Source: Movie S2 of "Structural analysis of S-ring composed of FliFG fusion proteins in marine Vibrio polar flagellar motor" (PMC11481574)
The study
The authors make a fusion of two rotor proteins of the Vibrio alginolyticus polar flagellar motor, FliF (which builds the MS-ring) and FliG (part of the C-ring), in E. coli. They purify the rings in detergent and study their structure, mainly by cryo-electron microscopy.

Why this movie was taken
To view purified rings in liquid by high-speed atomic force microscopy (tapping mode, bare mica, room temperature). There are no cells and no fluorescent markers; colour presumably shows height, brighter being higher (no colour scale is given). The fusion carries a FliG point mutation. The captions of Movies S1 and S2 both say G214S (strong switch bias), but the text says G214S or G215A (clockwise-locked rotation) rings were filmed, so this one may be G215A; unsure. Single panel, 0.15 s per frame, stated as real-time play; printed clock 0 to 9.45 s, with some frames in the file repeated. Scale bar 20 nm.

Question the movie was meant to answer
What do the ring and its surroundings look like in solution over time, when the fused FliG carries a mutation?

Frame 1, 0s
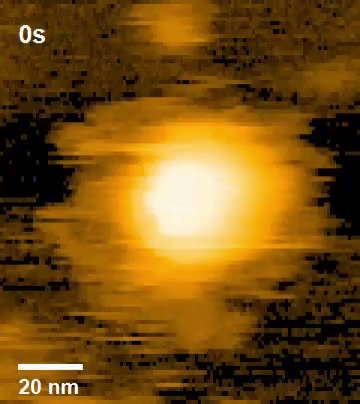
The particle is a purified flagellar rotor ring, built from many copies of one fused protein. The FliF part assembles the MS-ring, which in the cell sits in the inner membrane beneath the rod. The fused FliG part would lie on the cytoplasmic face, where stator units powered by sodium flow push on it to turn the flagellum. FliG's conformation also sets rotation direction, and the mutation (G214S or G215A) biases or locks that choice. Without membrane, stators, FliM or FliN, this ring should not rotate under power, so the movie asks how stable it is in solution and how mobile the material around it is.

At the start, one ring is adsorbed on the mica, intact enough to form a tall, compact dome. Its highest part spans about 23 nm, close to the S-ring diameter known from cryo-EM, though tip broadening and height saturation hide any pore or subunits. A much lower, ragged skirt reaches roughly 80 nm across. Its streaky margin suggests loosely held material moving during the scan, perhaps flexible FliG domains, detergent or loose protein; a single frame cannot decide. The very dark flanks are probably a levelling or feedback effect rather than gaps. Which face points up is not clear.

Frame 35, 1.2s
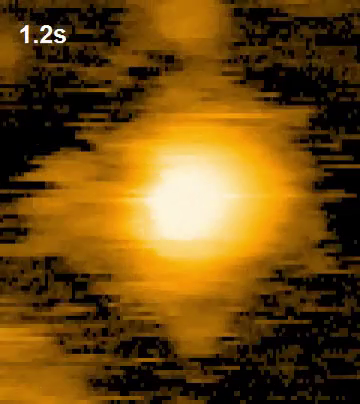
The ring stays assembled and fixed to the mica while the low material around it keeps rearranging. From 0 to 1.2 s, the tall core barely changes in width, height or position, as expected if FliF subunits are held together by stable contacts. No visible mark on it could reveal rotation.

The skirt changes outline in almost every scan, with lobes growing and shrinking on all sides and no steady trend. A low tail on one flank recurs throughout and briefly stretches away from the ring at 0.45 s; on the opposite side, faint material intermittently bridges toward a neighbouring particle. Feedback lag would mainly smear features along the scan lines, so it explains the fringes better than this tail and bridge, which run across them. Flexible FliG domains driven by thermal motion probably contribute, but the farthest lobes, about 50 nm from the core's centre, seem too distant for folded FliG alone. Loose protein or detergent, perhaps pushed by the tip, is likely there too. The mutation's effect cannot be isolated here.

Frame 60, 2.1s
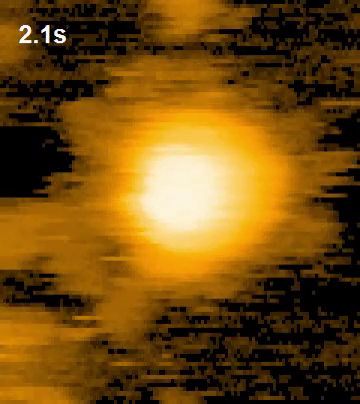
The low tail attached to the ring changes position, while the ring itself stays put and assembled. Until about 1.8 s the tail keeps nearly the same place and shape, then within two scans it swings roughly 30° around the ring, its body moving about 20 nm toward the material lying on the mica nearby. The tall core shifts only slightly, and the other lobes do not turn with it, so this is not evidence of the whole ring rotating.

A patch that holds still and then moves quickly suggests a weak contact with the mica that let go, probably under thermal motion or a push from the tip. The tail could be a tethered cluster of FliG domains or protein and detergent stuck to the rim; replacement of one patch by another is also possible. The rest of the skirt keeps fluctuating: a bridge toward the neighbouring particle is clearest at 1.35 s and then fades. FliF contacts therefore seem far more stable than whatever holds the periphery.

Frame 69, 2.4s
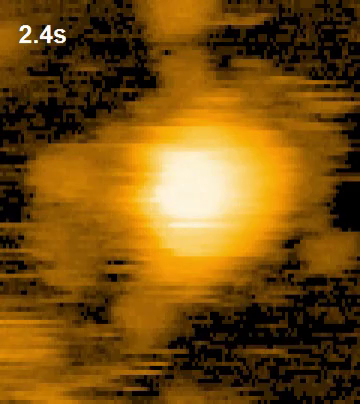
The ring stays assembled while its loose periphery takes up a new arrangement, mostly between 2.25 and 2.4 s. On the flank that had looked empty, a rounded lobe about 15 nm wide now lies some 35-40 nm from the core's centre, while the broad lobe next to it thins into patches. Material may have swung from one site to the other, but this could also be exchange, and line levelling exaggerates the empty flank. The tail hardly moves, so this is again local rearrangement rather than rotation of the ring.

Beyond the opposite flank, a small, nearly detached patch appears, too far out to be simply a folded FliG domain on the rim. It is probably loose protein or detergent. The bridge to the neighbouring particle has re-formed and lasts two scans, suggesting repeated weak contact.

The core's tallest area shrinks slightly and shifts about 4 nm, but abrupt steps between scan lines point to a brief tip-contact change or a small displacement, not loss of FliF subunits.

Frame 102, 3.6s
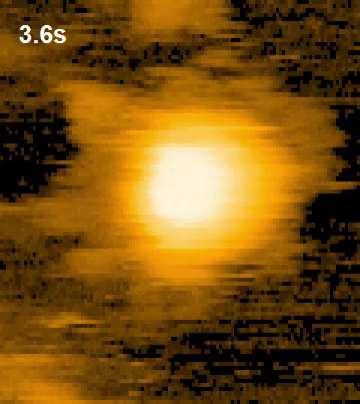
The ring's peripheral lobes behave like material that is tethered but only briefly held to the mica. The lobe that appeared at 2.4 s keeps roughly its place on its flank through 3.45 s. By the next scan, at 3.6 s, that site is empty and a similar lobe lies about 20 nm away around the rim, still near 40 nm from the core's centre. That equal distance fits one body swinging on a tether about 30° round the ring within 0.15 s, though loss of one patch and arrival of another remains possible.

The former tail breaks up earlier: from 2.7 to 3.3 s it gives way to several shifting lobes, and only low remnants are left by 3.6 s. Because the lobes change at different times, they give no clear sign of the whole ring turning, and no stators are present to drive it.

The bridge to the neighbouring particle returns around 3-3.3 s, then opens. The core's tall area still varies slightly without progressive loss, which supports a contact change at 2.4 s rather than departing FliF subunits.

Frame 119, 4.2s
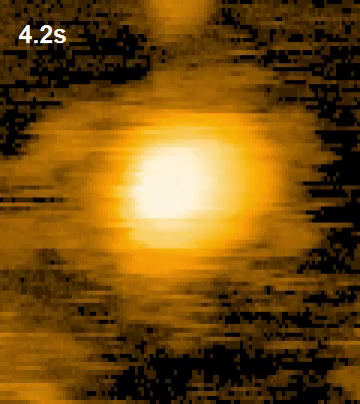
The ring's periphery alternates between separate, briefly held lobes and a smeared fringe. The lobe that reached its new site by 3.6 s stays there for four scans, until 4.05 s, still about 40 nm from the core's centre. By then two more lobes stand at roughly similar distances around the neighbouring rim, and by 4.2 s all three have blurred into a low, continuous skirt. This fits several tethered bodies that rest on the mica for tenths of a second, then move too fast for the scan. They could be FliG domains or loosely packed outer parts of FliF, although loose protein or detergent remains possible.

On another flank, an arm reaches outward at 3.9 s. Beyond the ring a detached body lies some 52 nm from the core's centre at 3.9 s and about 70 nm away at 4.05 s, when it is rounded and about 18 nm wide. Material this far out is probably loose, yet it looks much like the lobes, so a lobe's shape alone cannot show that it belongs to the ring.

The tall core appears displaced by about 4 nm at 4.2 s, but the neighbouring particle shifts similarly, so this may be image drift. The assembled core shows no loss.

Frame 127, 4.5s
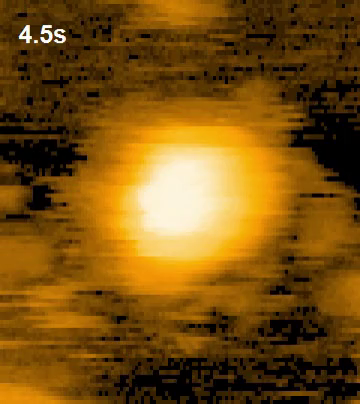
The ring's smeared fringe separates again into distinct patches while the core stays whole, so the 4.2 s skirt was a passing state rather than the start of disassembly. At 4.35 s a plateau still covers the side facing the neighbouring particle, and a block of material stands apart on the adjoining flank. By 4.5 s that block has gone, the plateau has shrunk to a low fringe with one small bump, and the opposite flank carries a lobe with a rounder, nearly detached patch beyond it. Such fast exchange probably reflects thermal motion of weakly held material, with possible help from the tip.

Tethered FliG domains could form the nearer lobes. The outermost patch is more likely loose protein or detergent: a separate rounded body lay about 69 nm from the core's centre at 4.35 s, and this may be the same one come closer.

The core moves about 4 nm away from the neighbouring particle, mostly after 4.35 s, while that particle's visible edge shifts only about 2 nm. Image drift alone does not explain this well, so the ring may have slipped on the mica, although scan distortion remains possible.

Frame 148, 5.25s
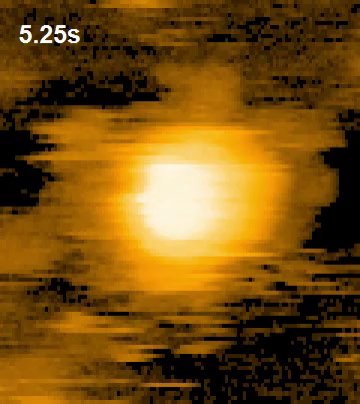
The ring's core holds together while one flank is repeatedly visited and vacated by peripheral material. This flank, nearly empty at 4.5 s, shows only a few streaked scan lines at 4.65 s, then a rounded lobe at 4.8 s. The lobe merges into a broad fringe at 4.95 s, is gone at 5.1 s except for another streak, and is back at 5.25 s, each time about 40 nm from the core's centre. The streaks suggest visits lasting only milliseconds. Returning to the same reach favours tethered material, perhaps FliG domains or a loose part of FliF, though passing protein or a sticky patch of mica could also explain it.

By contrast, the bump facing the neighbouring particle persists and extends between 4.65 and 5.25 s into a distinct lobe, also about 40 nm out. The detached patch seen at 4.5 s is gone by 4.65 s.

The core stays within about 2 nm of the place it took at 4.5 s, so that shift was lasting, as a slip on the mica would be. The neighbouring particle remains in view through 5.1 s, then at 5.25 s has almost left it and lies some 8 nm to one side, so it moves separately from the ring.

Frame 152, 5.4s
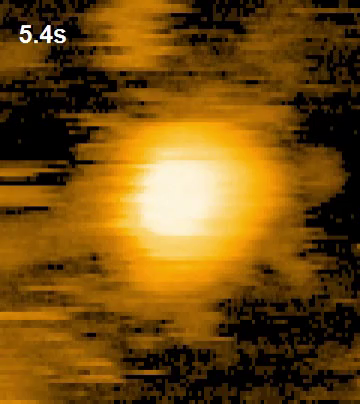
The ring's core stays assembled and nearly still while the material around it redistributes again within one scan. The lobe pointing toward the neighbouring particle at 5.25 s has shrunk to a low fringe, so the contact that seemed persistent was also temporary. The adjoining flank loses its broad lobe too, leaving a few detached streaks about 45 nm from the core's centre. Their abrupt starts and ends between scan lines suggest something that stays under the tip for only milliseconds, either a tethered domain at full reach or loose protein.

On the opposite flank, a broad fringe resolves into a rounded lobe, again about 40 nm out. Different flanks empty and fill independently, which fits several weakly held bodies better than the whole ring turning.

The neighbouring particle reaches perhaps 15 nm further into view and then ends abruptly at a scan line. Because the core hardly moves, that particle is probably mobile itself, rather than the image drifting.

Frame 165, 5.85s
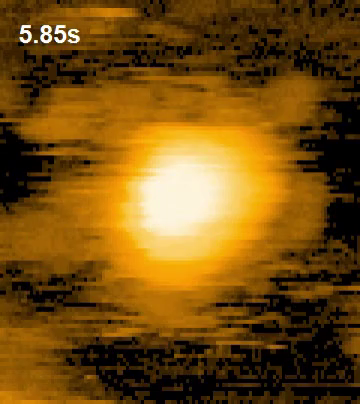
The ring's loose periphery spreads again, this time mainly over the flank that was empty at 5.4 s and the side facing the neighbouring particle. Streaked, short-lived contacts appear first at 5.55 s. By 5.7 s two lobes flank a dark notch, with forked material on the neighbour's side, and by 5.85 s these have merged into a broad plateau reaching about 45 nm from the core's centre. Stepwise filling suggests several flexible bodies, perhaps FliG domains or loose outer FliF, settling on the mica at different moments, though captured detergent or protein would look similar.

The opposite flank's single lobe becomes a continuous fringe by 5.55 s and lasts three scans, so a spread-out periphery can persist longer than the passing skirt at 4.2 s.

The neighbouring particle retreats to faint streaks as the facing side fills, but no visible bridge shows material changing hands. The core stays in place, with no sign of losing subunits.

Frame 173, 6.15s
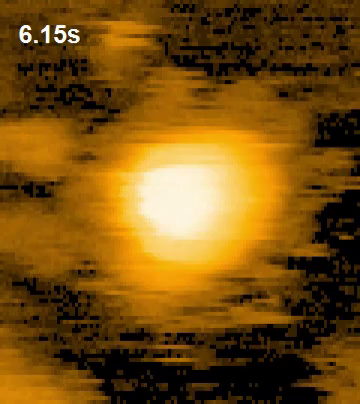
The ring's spread-out periphery gathers into separate bodies again, while its core stays whole and nearly still. Most of the change comes within one scan: by 6 s the broad plateau has pulled back on one flank, leaving a rounded lobe about 43 nm from the core's centre, with a low connection to the fringe. By 6.15 s the lobe lies roughly 5 nm farther out, and that connection is thinner. This could be a tethered cluster of FliG domains or loose FliF stretching outward, but at this distance detergent or protein drifting away is equally plausible.

A rounded patch stands clear of the ring at 6 s, about 54 nm out, then shifts and smears by 6.15 s as the ring's fringe extends toward it. It is probably the neighbouring particle itself, displaced along the mica: its usual place, occupied until 5.1 s, now shows at most a faint trace. That particle was rounded and steady earlier but has been streaky and jumpy since 5.4 s, as if its hold on the mica had loosened; release of material from the plateau is a less likely source. The ring's adjacent lower fringe persists through all three scans, so the periphery does not rearrange as one unit.

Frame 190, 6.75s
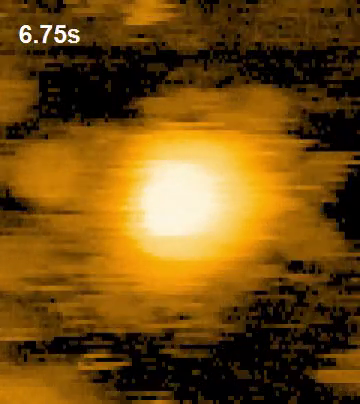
The ring's outlying lobe comes back toward the core instead of leaving, as a tether would allow, though a loose body could also wander back. It stood about 48 nm from the core's centre, then by 6.3 s lies some 40 nm out and rejoins the fringe. It blurs at 6.45 s, is lost in a ragged edge at 6.6 s, and a rounded lobe is back near 40 nm at 6.75 s. One flexible cluster of FliG domains or outer FliF could extend, recoil and settle again, but a replacement patch could look the same. Loose material is clearly available: at 6.3 s a rounded body lies alone on the mica about 62 nm from the core's centre.

Other flanks follow their own timing. Opposite the lobe, another forms by 6.45 s about 45 nm out, holds through 6.6 s, then merges into the fringe. A tail reaching about 50 nm, toward the side with no nearby lobe, is present only at 6.6 s. The neighbouring particle stays separate and recedes. The core remains assembled and in place.

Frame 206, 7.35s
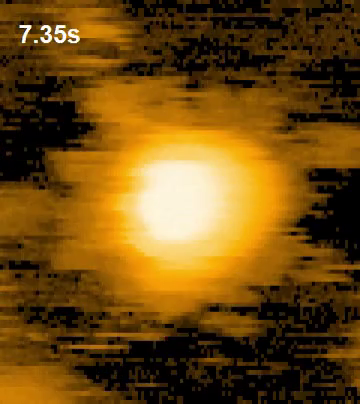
The ring's outlying lobe makes another inward and outward excursion, consistent with the tethered behaviour considered at 6.75 s. By 6.9 s its outer edge has drawn in by about 10 nm and the lobe merges with the rim. At 7.05 s a lobe stands out again roughly 45 nm from the core's centre, stays there at 7.2 s, then is gone by 7.35 s, leaving only low fringe.

On the adjoining flank, an even fringe at 7.05 s gives way to a rounded lobe at 7.2 s. At 7.35 s a lobe lies about 30° around the rim at nearly the same radius, near 37 nm. A flexible cluster of FliG domains or outer FliF may have swung on its attachment, but the first lobe could instead have moved there, or patches may have exchanged.

The core's flank facing the first lobe becomes jagged at 7.05 s and is smoother again by 7.35 s. That recovery suggests brief motion at the rim or unstable tip contact, not loss of FliF subunits; the core remains assembled and in place.

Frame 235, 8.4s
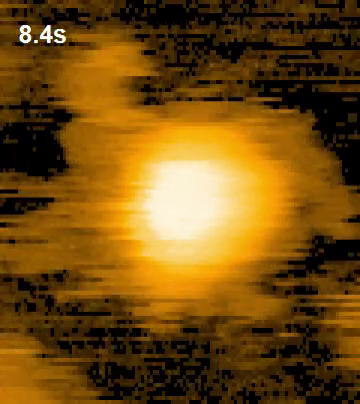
The ring's periphery breaks into separate rounded bodies and then spreads into a skirt again, while its assembled core stays in place. At 7.5 s the lobe seen at 7.35 s has drawn in to about 32 nm from the core's centre, and it then shrinks back into the rim. By 7.8 s several lobes stand out around the ring at once, roughly 34-42 nm out, as expected if many FliF-FliG copies carry flexible outer parts.

One of these, on the flank away from the earlier lobe, is joined to the fringe at 7.8 s. At 7.95 s it is a rounded body about 48 nm out with a low gap behind it. It lies nearer the rim, about 44 nm out, at 8.1 and 8.25 s, and its site is empty by 8.4 s. A thin tether could escape detection, so this may be a FliG cluster near full reach, or shed protein or detergent.

At 8.4 s a tall body about 48 nm out touches the fringe beyond the earlier lobe's flank. It is most likely the neighbouring particle: that particle reached into view at 8.25 s, and no separate one is seen at 8.4 s. If so, this is a contact made from outside rather than an extension of the ring.

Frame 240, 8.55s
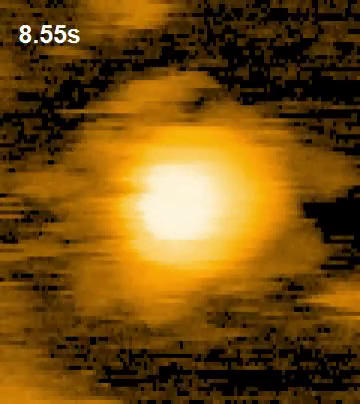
The ring loses the contact made at 8.4 s, and within one scan its periphery regroups while the core stays whole and nearly still. The touching body stood roughly 48 nm from the core's centre. At 8.55 s its site is bare, and a particle lies about 60 nm out, close to where the neighbouring particle has usually been in recent scans. The neighbour therefore probably came in, touched the fringe and withdrew within tenths of a second, so the contact was too weak to hold it.

An arched lobe now lies about 20° around the rim from the contact, some 37 nm out. It may be ring material that settled there, such as FliG domains or outer FliF, or a piece left behind by the neighbour; one scan cannot decide.

Elsewhere, the broad fringe on one flank has become two lobes on either side of a notch, though line levelling may deepen the gap. Nearby low material thins while the next stretch of rim thickens. These changes differ between flanks, which again fits independently moving, weakly held parts rather than the whole ring turning.

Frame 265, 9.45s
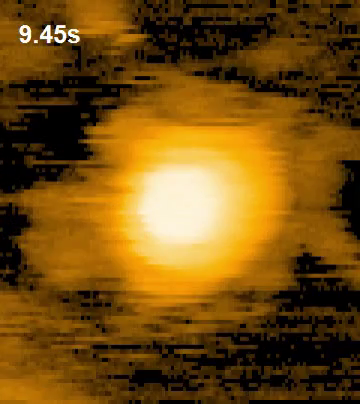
The ring ends the movie as it began, an assembled core with a mobile periphery, which suggests that its FliF-FliF contacts outlast many rearrangements of the outer material. The core keeps its size and place through 9.45 s.

The arched lobe vanishes by 8.7 s, while the neighbouring particle stays some 60 nm from the core's centre and does not touch the fringe again. On the opposite side, another outside body makes a similar brief contact. It lies about 60 nm out at 8.55 and 8.7 s; at 9 s material about 46 nm out joins the fringe and trails outward; at 9.15 s a lobe near 37 nm and a separate patch beyond 70 nm are left, and the lobe then shrinks. This suggests that loose protein or detergent can bind the rim weakly and leave again, although recoil of tethered FliG or outer FliF remains possible for the near lobe.

Several lobes ring the core at 9-9.15 s. By 9.45 s one flank is empty and the next carries a broad lobe, so the parts still move independently. This movie alone shows neither powered rotation nor any effect of the mutation.

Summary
In the cell, FliF builds the MS-ring in the inner membrane, and FliG on its cytoplasmic face receives stator force and sets rotation direction. Here purified, detergent-held FliF-FliG rings have no stators, so only stability and thermal motion can be watched. From 0 to 9.45 s one ring stays assembled on the mica, its tallest part about 23-25 nm across. Its low periphery rearranges in almost every scan. A tail swings about 30° near 1.8-2.1 s, and a lobe appears at 2.4 s, then apparently shifts around the rim between 3.45 and 3.6 s. Separate lobes blur into a skirt by 4.2 s and separate again by 4.5 s. One outlying lobe withdraws and re-extends between 6.15 and 7.2 s, and several lobes stand out together at 7.8 s and 9-9.15 s. A neighbouring particle, steady until about 5.1 s, becomes mobile and probably touches the ring's fringe at 8.4 s; another outside body does so on the opposite side at 9 s. FliF contacts are thus probably much more durable than whatever holds the outer material, which may be FliG, loose outer FliF, detergent or free protein.

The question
The movie answers it partly. In solution, this mutant ring looks like a tall, compact core in a low, ragged, mobile surround. The core is essentially unchanged at 0, 3.6, 5.4, 6.75 and 9.45 s, while the surround differs each time: at 6.75 s a rounded lobe stands on a flank that held only streaks at 5.4 s, and by 9.45 s the broad lobe lies on the next flank. No pore, subunits or FliG domains are resolved, so the surround's identity stays open. Disordered FliG is plausible, since in Salmonella FliF-FliG rings made without the other rotor proteins the FliG part is variably ordered [PMC6079021]. The companion movie, captioned G214S, shows the same kind of steady core, shifting lobes and isolated bodies. With no unmutated ring for comparison and uncertainty over G214S or G215A, the mutation's effect cannot be judged.

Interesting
1. Rounded lobes repeatedly stop about 37-46 nm from the core's centre (4.05, 5.25, 6.75, 7.05 s). This suggests tethers with a limited reach. Confidence is low to moderate: closer bodies merge with the core's slope, the field ends near 56 nm on two sides, and the assembled Vibrio C-ring is only 46-49 nm across [PMC7505661], so folded FliG would have to extend well past its normal radius. FliF-only rings, FliG truncations or altered linkers should shorten or remove the lobes.

2. Lobes often look about 15 nm wide and hold for several scans before moving, so several FliG copies may cluster and move together. Confidence is low, because tip broadening widens any small protein, and isolated bodies of similar size lie 60-70 nm from the core (4.05, 4.35, 6.3 s); some lobes may be such bodies briefly bound to the rim. Tests: lower force, rinsing away free material, other surfaces, and crosslinking FliG before imaging.

3. The core's lower shoulder stays on the same side throughout. If this is a real tilt or uneven FliG packing, the ring is not turning freely. Confidence is very low, since feedback lag along the scan line would look similar, and the companion movie shows the shoulder on the same side. Reversing or rotating the scan direction, or attaching a marker to one subunit, would tell.

